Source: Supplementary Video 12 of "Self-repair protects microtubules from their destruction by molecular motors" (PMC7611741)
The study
The authors use purified proteins in vitro, with no cells, to ask how moving molecular motors (kinesins and dynein) affect the microtubules they move on, with or without free tubulin dimers in solution.

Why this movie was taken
It belongs to the two-colour motility assays. Microtubules were grown from seeds attached to a micropattern, leaving the GDP-tubulin shaft and the stabilising GMPCPP cap at the far end unattached. Red marks the tubulin of the pre-assembled microtubule (3% labelled). Green marks the tubulin supplied as free dimers (14 µM) while the motor Klp2 (10 nM, a fission yeast kinesin-14, not shown in a colour of its own) was present with ATP; the methods give about 40 min for this step. The green dimers were then replaced by unlabelled tubulin before imaging, so the movie shows the state after the motor step. Single panel, red and green overlaid, TIRF microscopy, one image per second; printed clock 0 to 23 s. Scale bar 10 µm.

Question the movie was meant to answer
After exposure to motors and free green tubulin, how are the red and green signals distributed along the microtubule, and how do they behave over time?

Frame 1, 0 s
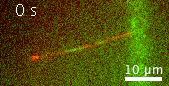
This is a purified system built around one microtubule. Its seed is held on the micropattern, and the shaft, mostly GDP-tubulin, extends freely to a GMPCPP cap that protects the distal end. GDP lattice is strained and depolymerises quickly from an exposed end, but within an intact shaft dimers are held by neighbours on all sides, so the classical view allows exchange only at the tips. The experiment asks whether Klp2, a minus-end-directed kinesin-14, loosens dimers as it steps, letting free tubulin fill the gaps. Because the second tubulin label was supplied only during the motor step and then replaced, any label kept along the shaft should mark dimers that arrived then.

The microtubule is still standing in a shallow bow, about 27 µm from pattern edge to cap; the cap is the brightest spot of pre-assembled tubulin. The original label is continuous to the cap, but a stretch of roughly 4–5 µm, between mid-shaft and cap, also carries the later-supplied tubulin, and a shorter patch nearer the pattern does too. The original signal in the long stretch is no lower than in the shaft beyond it, so complete replacement there is unlikely; new dimers in some protofilaments would fit, perhaps at damaged sites. A single noisy frame cannot exclude tubulin stuck to the surface or a short microtubule lying alongside; incorporated dimers should move with the shaft. The broad band at the pattern carries mainly the later-supplied label, so it is probably free tubulin adsorbed there.

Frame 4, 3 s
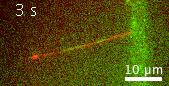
The microtubule stays intact and keeps its two-label pattern, so the later-supplied tubulin is not visibly exchanging with the unlabelled pool on this timescale. The long stretch between mid-shaft and cap carries that label in every frame, with shaft carrying almost only original tubulin on either side. The shorter patch, about 8–10 µm from the pattern, is also present in every frame and at 3 s is as bright as the long stretch, so it is a real second site. Changes in the apparent edges of both are within frame-to-frame noise.

The shaft is already flexing thermally. The bow seen at 0 s nearly straightens by 2 s, and the capped end swings about 0.3 µm one way and then 0.6 µm back by 3 s, while the pattern end hardly moves. Over the three seconds the main stretch travels sideways by almost half a micrometre, and the later-supplied label stays on the line of the original tubulin. Tubulin stuck to the glass would have stayed put, so this favours dimers attached to the microtubule, though a short microtubule bound alongside would move too.

Neither the shaft nor the cap visibly shortens. Three seconds is a weak stability test, since an uncapped GDP shaft typically loses only about a micrometre in that time.

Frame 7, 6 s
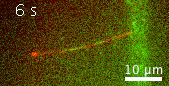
The microtubule is now flexing more strongly, and the bend runs through the lattice carrying the later-supplied tubulin. The capped end swings sideways by about 0.7 µm, mostly in the last second, while the pattern end stays nearly fixed, and the bow of the shaft deepens from about 0.3 to 0.9 µm. Thermal forces alone can do this: with a typical persistence length of a few millimetres, a filament this long, clamped at one end, should wander by a micrometre or so at its tip.

The main later-labelled stretch and the second patch remain on the curved shaft, which shows no sharp kink, so neither is an obvious hinge or break. The main stretch shifts only about 0.2 µm, opposite to the cap, so this interval adds less to the test of attachment than the first three seconds did. Its small shift is what a bending filament does between a fixed base and a swinging tip, and needs no contact with the surface.

The pattern-to-cap span stays near 27 µm, so the shaft shows no sign of depolymerising.

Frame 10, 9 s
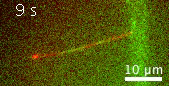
The later-supplied tubulin behaves as part of the microtubule, travelling sideways with the shaft as it bends. Between 7 and 8 s the capped end swings about 0.6 µm while the main later-labelled stretch moves about 0.7 µm the opposite way, so the arc nearly straightens. By 9 s the cap has barely moved, but the stretch has swung back by about 0.8 µm and the arc has returned. Opposed, reversing movements of middle and tip fit thermal bending of a tethered filament in more than one mode.

These are the largest movements of the stretch so far, and through them its label stays on the line of the original tubulin. Adsorbed tubulin would have stayed put. That favours dimers built into the lattice, though a short microtubule bound closely alongside would move too.

At 9 s the bend is spread gradually along the distal shaft, from the cap-side part of the stretch to the cap, so there is no sign of local softening at the stretch's edge. The second patch persists and the span remains about 27 µm, so the lattice still holds.

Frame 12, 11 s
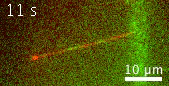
The microtubule relaxes from its arc to a nearly straight line, so the 9 s curvature was elastic and left no lasting kink. The capped end moves about half a micrometre away from its 9 s position by 10 s, then partly returns. The middle of the shaft, including the main later-labelled stretch, moves the other way by about half a micrometre over the two seconds, mostly between 10 and 11 s. The curvature that ran from that stretch to the cap disappears, as expected of a continuous elastic filament without a soft hinge.

The later-supplied tubulin again stays on the shaft's line as it moves, and the second patch persists 8–10 µm from the pattern. The main stretch looks slightly shorter at 10 and 11 s, about 4 µm, but its apparent edges vary by about a micrometre between frames through noise. There is no sign of dimer loss, and 4–5 µm remains a fair length.

The span remains about 27 µm, with no break or depolymerisation.

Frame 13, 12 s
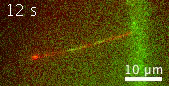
The microtubule bows again in under a second. The middle of the shaft swings sideways by about 0.4 µm while the cap and pattern end stay nearly in place, so the straight line of 11 s becomes a shallow arc. A bulge between two nearly still ends suggests that more than one thermal bending mode is active, though brief contact between the cap and the surface could also hold the tip. The arc has now relaxed and re-formed on the same side, as expected of an elastic shaft.

The main later-labelled stretch rides on the bulge, again supporting its attachment to the microtubule. The second patch, 8–10 µm from the pattern, also lies on the displaced shaft. Its signal is about the same as a second earlier, although it stands out more because the background in that channel has dropped; no labelled dimers are supplied now. The main stretch is still about 4–5 µm long, and the span remains about 27 µm.

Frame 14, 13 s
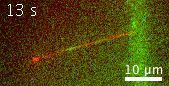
The microtubule springs back from its 12 s bow to a nearly straight line within a second, again behaving as one elastic filament. The capped end swings sideways by about 0.6 µm while the main later-labelled stretch moves about 0.4 µm the other way, with the pattern end hardly moving. The cap's freedom to move weakens my 12 s suggestion that surface contact was holding the tip; if there was contact, it was brief. Thermal bending remains sufficient.

The main stretch again travels with the shaft. Neither label changes measurably: the original tubulin between the stretch and the cap is as bright as it was at 12 s, and the second patch, though it looks fainter, is within the noise of single frames. The lattice composition therefore appears steady through this recoil. The span remains about 27 µm, with no sign of breakage or depolymerisation.

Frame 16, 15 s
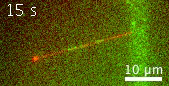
The microtubule stays close to straight and intact, with only small thermal movements. The capped end swings sideways by nearly half a micrometre at 14 s and comes partly back by 15 s, while the pattern end and the middle of the shaft barely shift. This interval therefore adds little to the test of whether the later-supplied tubulin moves with the shaft.

The second site shows well here. The patch 8–10 µm from the pattern, fainter at 14 s, stands out at 15 s over about 2 µm, separated from the main stretch by shaft carrying almost only original tubulin. Its constant position supports two separate regions where dimers arrived during the motor step, as expected if replacement begins at local weak points. The patch has probably not gained tubulin: the change is within single-frame noise, and at 15 s that channel also brightens across the background and pattern.

The main stretch remains in place and the span is still about 27 µm, so neither site shows signs of failing.

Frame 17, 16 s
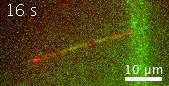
The microtubule bends into a shallow arc that bulges to the opposite side from all its earlier clear bows, so its curvature has reversed. The change comes mainly from its free end: the cap swings sideways by about 0.4 µm while the pattern end stays fixed and the middle shifts by about 0.2 µm the other way, leaving the main stretch about 0.4 µm off the line joining the two ends. Bowing to either side is what thermal bending of a flexible filament should produce, and it argues against a permanent curve set by the replaced lattice. It needs no active motor.

Both later-labelled sites lie on the curved shaft. The patch 8–10 µm from the pattern is as bright as the main stretch in this frame, and the shaft between the two sites still carries almost only original tubulin, so two separate regions of tubulin arrival remain the better reading. The extent of the main site is unchanged within noise.

The curve is smooth through both sites, giving no hint of a hinge, and the span remains about 27 µm.

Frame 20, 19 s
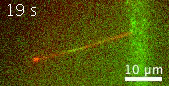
The microtubule flips its curvature back within a second. It keeps the 16 s arc at 17 s, which deepens to about 0.7 µm at 18 s as the cap swings outward by roughly half a micrometre. By 19 s the cap has swung back by about 0.9 µm, while the middle has moved the other way by around 0.6 µm, ending about 0.4 µm on the far side of the line joining the two ends, the side it favoured in its bows up to 12 s. The pattern end hardly moves. Such fast switching between the two sides fits thermal fluctuation of a flexible filament and further weakens the idea of a permanent bend set by the replaced lattice.

The main later-labelled stretch crosses with the shaft, still 4–5 µm long within noise. This is further evidence against tubulin adsorbed to the glass, but a short microtubule bound alongside would also follow. The patch 8–10 µm from the pattern looks fainter at 19 s, within single-frame noise, and is still distinct from the original tubulin on either side of it. The span remains about 27 µm, so the lattice has survived this bending without visible breakage or shortening.

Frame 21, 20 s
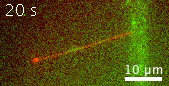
The microtubule relaxes the shallow bow of 19 s and is almost straight again, so this bend was as elastic as the earlier arcs. The movement is small: the cap shifts by only about 0.2 µm and the middle of the shaft by about 0.1 µm, which brings the middle closer to the line joining the two ends, and the pattern end stays fixed. That is too little to test again whether the later-supplied tubulin follows the shaft.

The main later-labelled stretch stays between mid-shaft and cap, about 4 µm long and as bright as a second earlier. The second site, 8–10 µm from the pattern, is near its faintest here but still stands above the shaft on either side, which carries almost only original tubulin. Its variation between frames is no larger than the noise, so it shows no dimer loss. The span remains about 27 µm.

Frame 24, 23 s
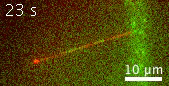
The microtubule ends the movie intact and nearly straight, still making small thermal movements. Its capped end swings about half a micrometre at 21 s, returns at 22 s and swings out again by slightly less at 23 s, while the middle and pattern end barely move.

Both later-labelled sites persist: the main stretch over roughly 4 µm, and the second patch, clear at 21 and 23 s, about 9 µm from the pattern, with mostly original tubulin between them. Local, stable incorporation during the motor step remains the best reading, although Klp2, like other kinesin-14s, might crosslink a short microtubule alongside.

The span is still about 27 µm. In 23 s an uncapped GDP shaft would typically lose several micrometres, so this is a stronger stability test than at 3 s: neither site has opened into a shrinking end. One microtubule without a motor-free comparison cannot show that Klp2 caused the exchange, rather than pre-existing defects or spontaneous dimer loss.

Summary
A seed on the micropattern holds the microtubule, and a GMPCPP cap protects the far end of its GDP-tubulin shaft, so new dimers found mid-shaft did not come from growth at the present tip. At 0 s the shaft already carries later-supplied tubulin in a stretch of roughly 4.5 µm, about 14–18.5 µm from the pattern. A shorter patch, 8–10 µm from it, is nearly as bright, and the shaft between and beyond carries almost only original tubulin. This pattern persists to 23 s, as expected when labelled dimers are no longer supplied.

Meanwhile the shaft bends thermally. It is bowed at 0 s, nearly straight at 2 s, bows on the same side at 5–7, 9 and 12 s with brief straightening at 8, 11 and 13 s, arcs to the opposite side at 16–18 s, flips back at 19 s and ends nearly straight. The cap wanders while the pattern end stays almost fixed. Pattern-to-cap length stays near 27 µm, with no break or depolymerisation.

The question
The movie answers the descriptive question clearly. Original tubulin marks the cap and the whole shaft, and later-supplied tubulin occupies two separate regions along it. Both regions are present in every frame and keep their positions along the shaft; their flicker is no larger than the noise. In both, the later label follows the sideways movement of the original one to within about 0.05–0.1 µm, most clearly at 0–3, 7–9 and 18–19 s, ruling out tubulin fixed to the glass.

The movie answers the mechanism only partly. It supports local incorporation, but a microtubule bound closely in parallel remains possible, exchange was not watched, and no motor-free control appears. That matters because lattices can lose and regain tubulin without motors (PMC13159159). The paper's companion Klp2 movie gives context: without free tubulin the long capped shafts are gone by 4 min, whereas with it they still stand at 60 min, and a later review describes the same protection (PMC10022682). The stability seen here is thus expected with unlabelled tubulin in solution.

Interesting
First, the main stretch spans several micrometres, well beyond the optical blur, yet the original tubulin there is as bright as in the shaft beyond it, and at most about a fifth below the general decline from pattern to cap. Full replacement of every protofilament is therefore unlikely. Exchange in a few protofilaments, spreading from a defect or merging from neighbouring sites, would fit, and so would an added microtubule. Confidence is moderate for the length and low for the mechanism. Imaging during the motor step would show spreading, and calibrated two-channel profiles would separate replacement from addition.

Second, bends pass smoothly through both sites, including at 9 s, when the curvature is spread along the distal shaft. The replaced lattice may therefore remain mechanically continuous. Confidence is moderate that there is no obvious hinge and low that stiffness is normal. Curvature statistics from many microtubules, or flow bending before and after the motor step, would test this.

Third, the cap's average position shifts by about 0.8 µm between the first and second halves of the movie, while the glass, the pattern end and the proximal shaft move much less. A turning anchor should have carried the middle along as well, so slow thermal bending of the distal shaft is the likelier cause, with residual flow possible. Confidence in a lasting shift is low; longer recordings with neighbouring filaments would distinguish these.

